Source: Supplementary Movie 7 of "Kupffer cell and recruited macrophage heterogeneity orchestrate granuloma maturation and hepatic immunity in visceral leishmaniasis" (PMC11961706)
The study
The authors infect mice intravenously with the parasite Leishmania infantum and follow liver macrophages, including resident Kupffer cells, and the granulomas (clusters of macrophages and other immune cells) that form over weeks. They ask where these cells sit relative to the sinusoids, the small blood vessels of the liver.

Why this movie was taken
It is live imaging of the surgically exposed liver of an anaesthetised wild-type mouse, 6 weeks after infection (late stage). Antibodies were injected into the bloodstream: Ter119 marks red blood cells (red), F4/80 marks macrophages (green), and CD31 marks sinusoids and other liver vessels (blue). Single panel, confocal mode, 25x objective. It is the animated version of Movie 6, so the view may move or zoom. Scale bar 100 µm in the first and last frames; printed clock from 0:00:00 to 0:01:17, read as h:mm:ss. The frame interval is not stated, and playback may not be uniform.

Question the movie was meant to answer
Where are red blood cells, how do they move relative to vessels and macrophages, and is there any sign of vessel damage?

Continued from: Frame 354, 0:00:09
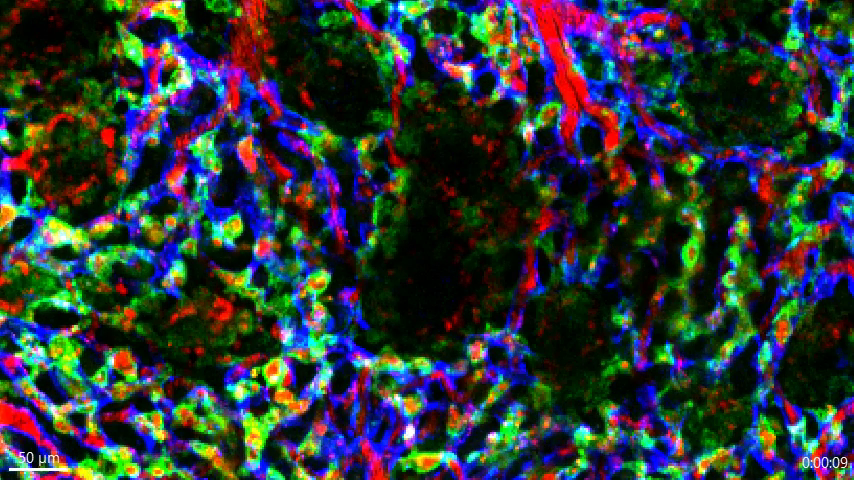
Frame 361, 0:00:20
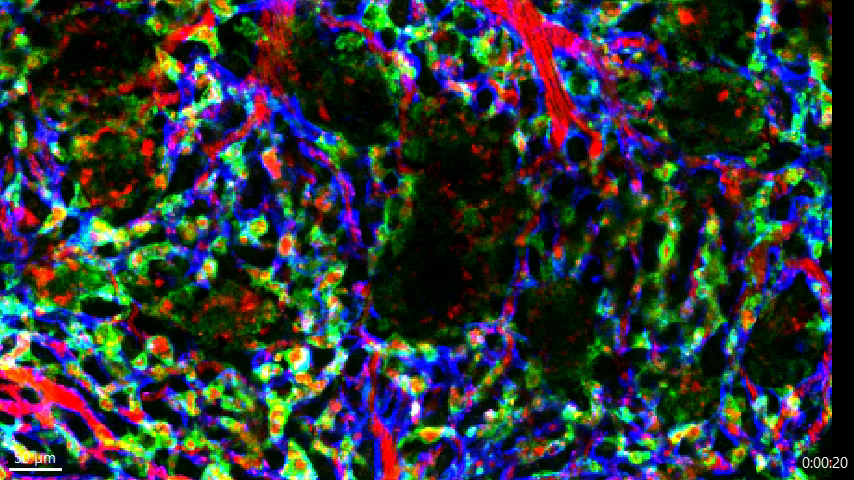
Red cells enter a very narrow passage between two granuloma-like areas, while nearby macrophages keep the Ter119 they already hold. The passage carries only faint Ter119 at 0:09. By 0:11 a thin column fills it, then it thins near 0:14 and its lower part is strongly filled again by 0:20. It is about 8 µm wide, little more than one red cell, so cells probably squeeze through in near-single file, as short trains rather than as a lodged plug. Part of it has almost no CD31 border, again showing that missing CD31 does not place red cells outside vessels.

Just below it, a rounded F4/80-rimmed macrophage keeps its Ter119 core throughout, consistent with uptake or firm adhesion. The marginal body beside the broken Ter119 ring also stays put.

At about 0:12 to 0:13 the whole tissue shifts once, probably with breathing or a small twitch. A bright Ter119 patch at the edge of the ringed lesion dims by more than half at that moment, and the curved patch in the other lesion blurs without advancing. Their timing points to a change of focal plane, so no active leak is visible.

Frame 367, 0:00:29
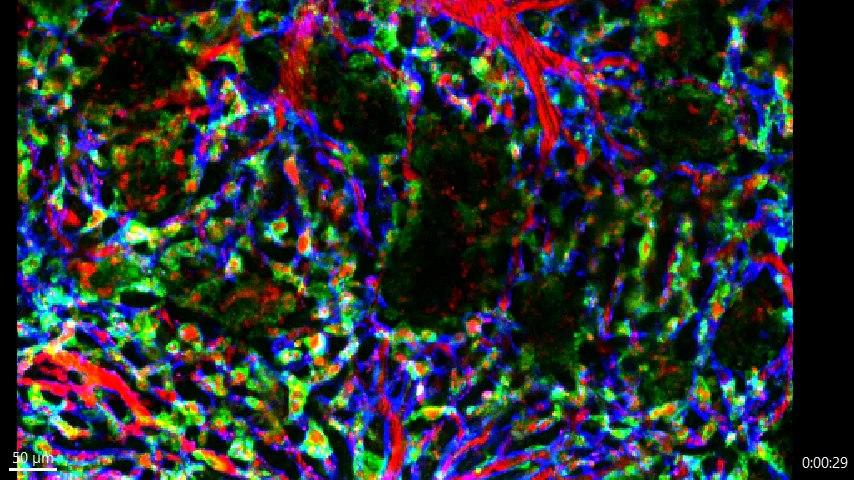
Red cells keep slipping through the narrow passage between the two granuloma-like areas in brief, uneven trains. Its lower part holds a clear Ter119 column at 0:21, thins within about 2 s, regains a longer faint column by 0:26 and keeps only a short segment by 0:29. This argues against a red cell permanently lodged there, although a focal shift could alter so thin a channel. By 0:27 a Ter119 streak also strengthens along the upper margin of one of these lesions, with another in a CD31-lined channel just beyond, so blood still reaches the granuloma edge.

The rounded F4/80-rimmed macrophage below the passage holds its Ter119 core throughout, again favouring uptake or firm adhesion. In the neighbouring lesion, the diffuse Ter119 patch resolves back into its curved arc by 0:27 to 0:29, in much the same place. Retained red cells or debris moving through focus fit this better than fresh leakage. No spreading front is visible.

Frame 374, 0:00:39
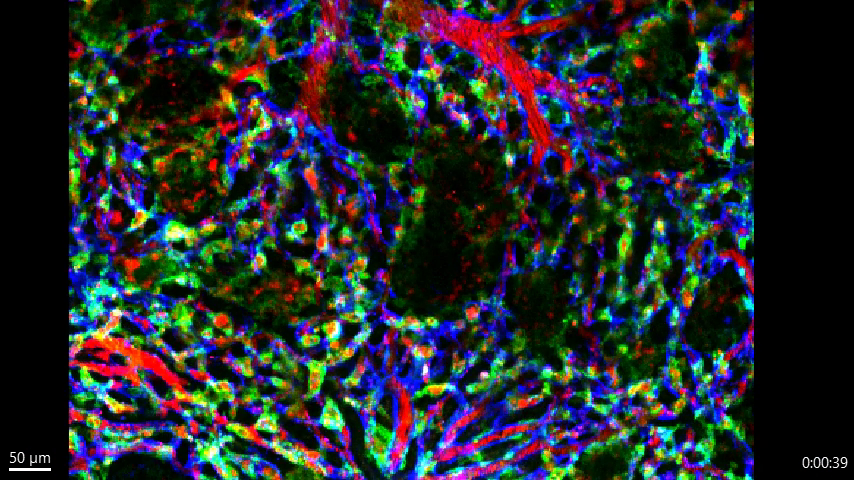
Blood keeps reaching the granuloma margins in short pulses, and each pulse drains away without entering the lesions. The Ter119 streak along the upper margin of one granuloma-like area, strong at 0:29, falls to about half within 3 to 4 s, partly returns near 0:36 and is weak again by 0:39. The narrow passage between this lesion and its neighbour refills at 0:30 to 0:32, including its upper part, thins by 0:35, briefly regains a short segment near 0:38 and is then nearly clear. Such out-of-step filling in neighbouring channels fits local resistance better than a single pressure change, although a focal shift could hide part of so thin a column. The large vessel below stays filled, so general supply appears maintained.

Beside the passage, the rounded macrophage keeps its Ter119 core as its F4/80 rim looks thinner by 0:39, probably because the plane cuts it differently. The neighbouring lesion's Ter119 arc fragments slightly but does not advance, and specks in the central core stay scattered, so no active leak is visible.

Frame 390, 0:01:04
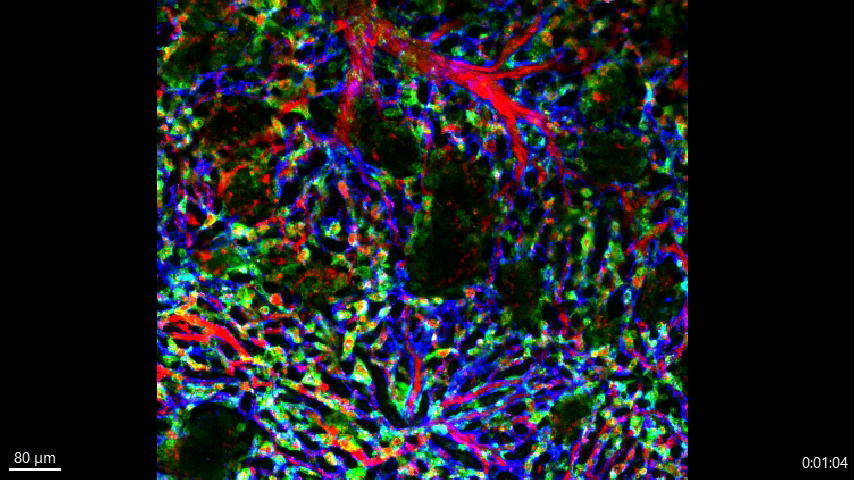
The wider view shows lesions set among sinusoids that still carry red cells, so the disruption is focal. CD31-lined channels run radially toward a common junction below the central lesion, several with Ter119 columns, as expected around a central venule, although no filled venule lumen is visible in this plane. Just beyond the junction, a dense Ter119 column stays in place, so this channel is packed or its flow is too dense to show gaps. Another rounded area, roughly 100 µm across, is almost free of all three markers. It is probably a further granuloma; a normally perfused vein should contain Ter119.

Filling remains uneven. The short curved channel leading to the F4/80-rimmed cell gains Ter119 from about 0:46 and keeps it to 1:04, repeating the change seen in the earlier replay of these same seconds. The branching vessel and the broad vessel near the tissue edge stay filled, so supply continues.

Rounded macrophages nearby keep their Ter119 cores. On the margin of the ringed lesion, a Ter119 wedge without a CD31 border brightens from about 0:58, as in the first pass. It does not extend into the core and could be a poorly labelled channel, red cells outside a vessel or focal drift. The other lesion's arc re-forms without advancing.

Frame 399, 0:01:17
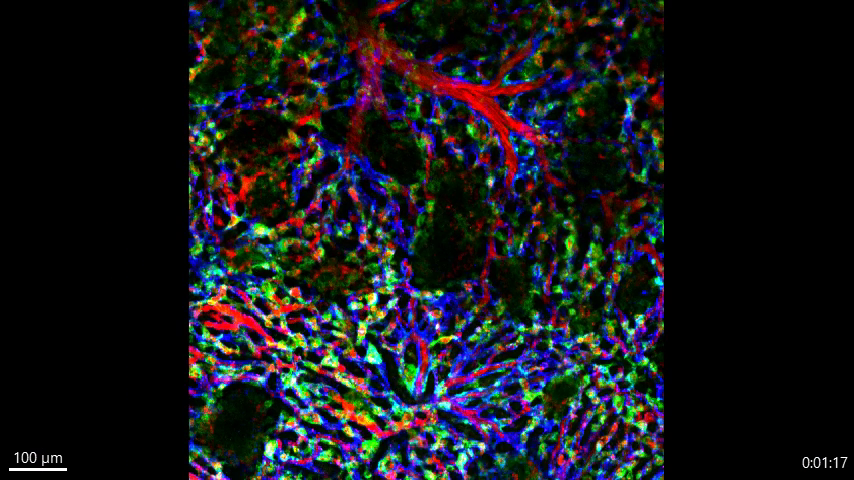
Blood is still reaching the granuloma margins as the recording ends. A channel continuing inward from the broad vessel near the tissue edge holds only separate Ter119 spots at 1:04, then fills into a thick streak from about 1:11 and keeps it to 1:17. Red cells probably entered or packed there between neighbouring macrophages, though focus drift may have added to it. The sinusoid along the central lesion's flank also gains a Ter119 column, repeating the late refill seen in earlier replays of these seconds. The dense column just beyond the radial junction persists.

The rounded area below the broad vessel holds weak F4/80, including a ring-shaped cell inside its margin that persists throughout, and a few Ter119 specks. This supports a granuloma over an empty vein. In the lesion above it, the Ter119 arc blurs without advancing. The Ter119 wedge on the ringed lesion's margin stops growing after about 1:08 and its core stays dim, which does not look like continuing bleeding.

Together, the evidence favours uneven sinusoidal perfusion and red cells retained with macrophages. No clear active leakage is visible, but 77 s in a drifting plane cannot exclude earlier vessel damage.

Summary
In this infected liver, red cells still flow through a sinusoidal network broken up by granuloma-like areas, while macrophages along the sinusoids hold Ter119-positive material. The movie replays one 77 s recording, partly backwards and with channels switched off. The large branching vessel stays filled throughout. Smaller CD31-lined channels fill and empty out of step: near the venule-like convergence, red-cell signal shifts between branches within a second or two (0:01–0:08, and a brief refill at 0:21–0:23), and a passage about 8 µm wide between two lesions carries brief trains (0:09–0:39). These swings occur while neighbouring F4/80-positive macrophages barely change, so they reflect flow more than motion. Other channels fill and stay filled, including a short curved one from about 0:46. Several F4/80-rimmed cells keep Ter119 cores as red cells pass, favouring uptake or firm adhesion. The central lesion's core stays nearly free of CD31 and weak in F4/80. Local resistance from macrophages or lesions could explain the uneven flow, but the movie does not measure it. The tissue shifts once at about 0:12–0:13, and slow focal drift grows after about 1:05, so late fillings are less certain.

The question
The movie answers this partly. Red cells fill large vessels and many CD31-lined sinusoids, pass close to macrophages and reach granuloma margins (0:09, 0:29, 1:17). Other Ter119 signal stays in or against F4/80-positive cells throughout. Ter119 spots and arcs also lie inside lesions without clear CD31 borders, where they could be extravascular red cells, debris or blood in poorly labelled channels. CD31-only frames (0:45) show an interrupted network, consistent with vessel loss or displacement, but no clear wall rupture. Two events look most like leakage. A patch near one lesion covers about 1,000 µm² at 1:06–1:09 but is mostly gone by 1:13, as passing blood would be. A wedge on the ringed lesion's margin grows from about 0:58 to 1:08 and then stops, without Ter119 rising in the core. Active bleeding is therefore not seen; earlier or subtle damage cannot be excluded in a drifting plane.

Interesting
First, neighbouring sinusoids fill independently, and one fills up against an F4/80-rimmed cell. Swollen macrophages may throttle flow. I am fairly sure of the intermittency, but not of the cause: CD31 at that channel halves as it fills, so a focal shift could mimic packing. Fast volumetric imaging with a plasma tracer, with and without macrophage depletion, would test it.

Second, one macrophage holds several Ter119 spots (1:18), and a Ter119-bright body spans about 20 µm. This suggests red-cell uptake. In mice with long-standing L. donovani infection, over a quarter of splenic macrophages contain engulfed red cells (PMC4778860), but bound Ter119 antibody could itself promote clearance here. I am moderately sure of retention, not engulfment. Dye-labelled red cells without Ter119 antibody, uninfected controls and electron microscopy would separate these.

Third, Ter119 arcs and a broken ring persist within lesions (0:09). They could be old leakage, trapped red cells, red cells carried in by macrophages moving out of the sinusoids or, speculatively, local red-cell production, since Ter119 also marks late erythroblasts and marrow erythropoiesis falls in L. donovani-infected mice (PMC6305626). I am unsure. Cleared-tissue three-dimensional imaging with a long-circulating dextran, a second endothelial marker and CD71 plus nuclear staining would distinguish them.

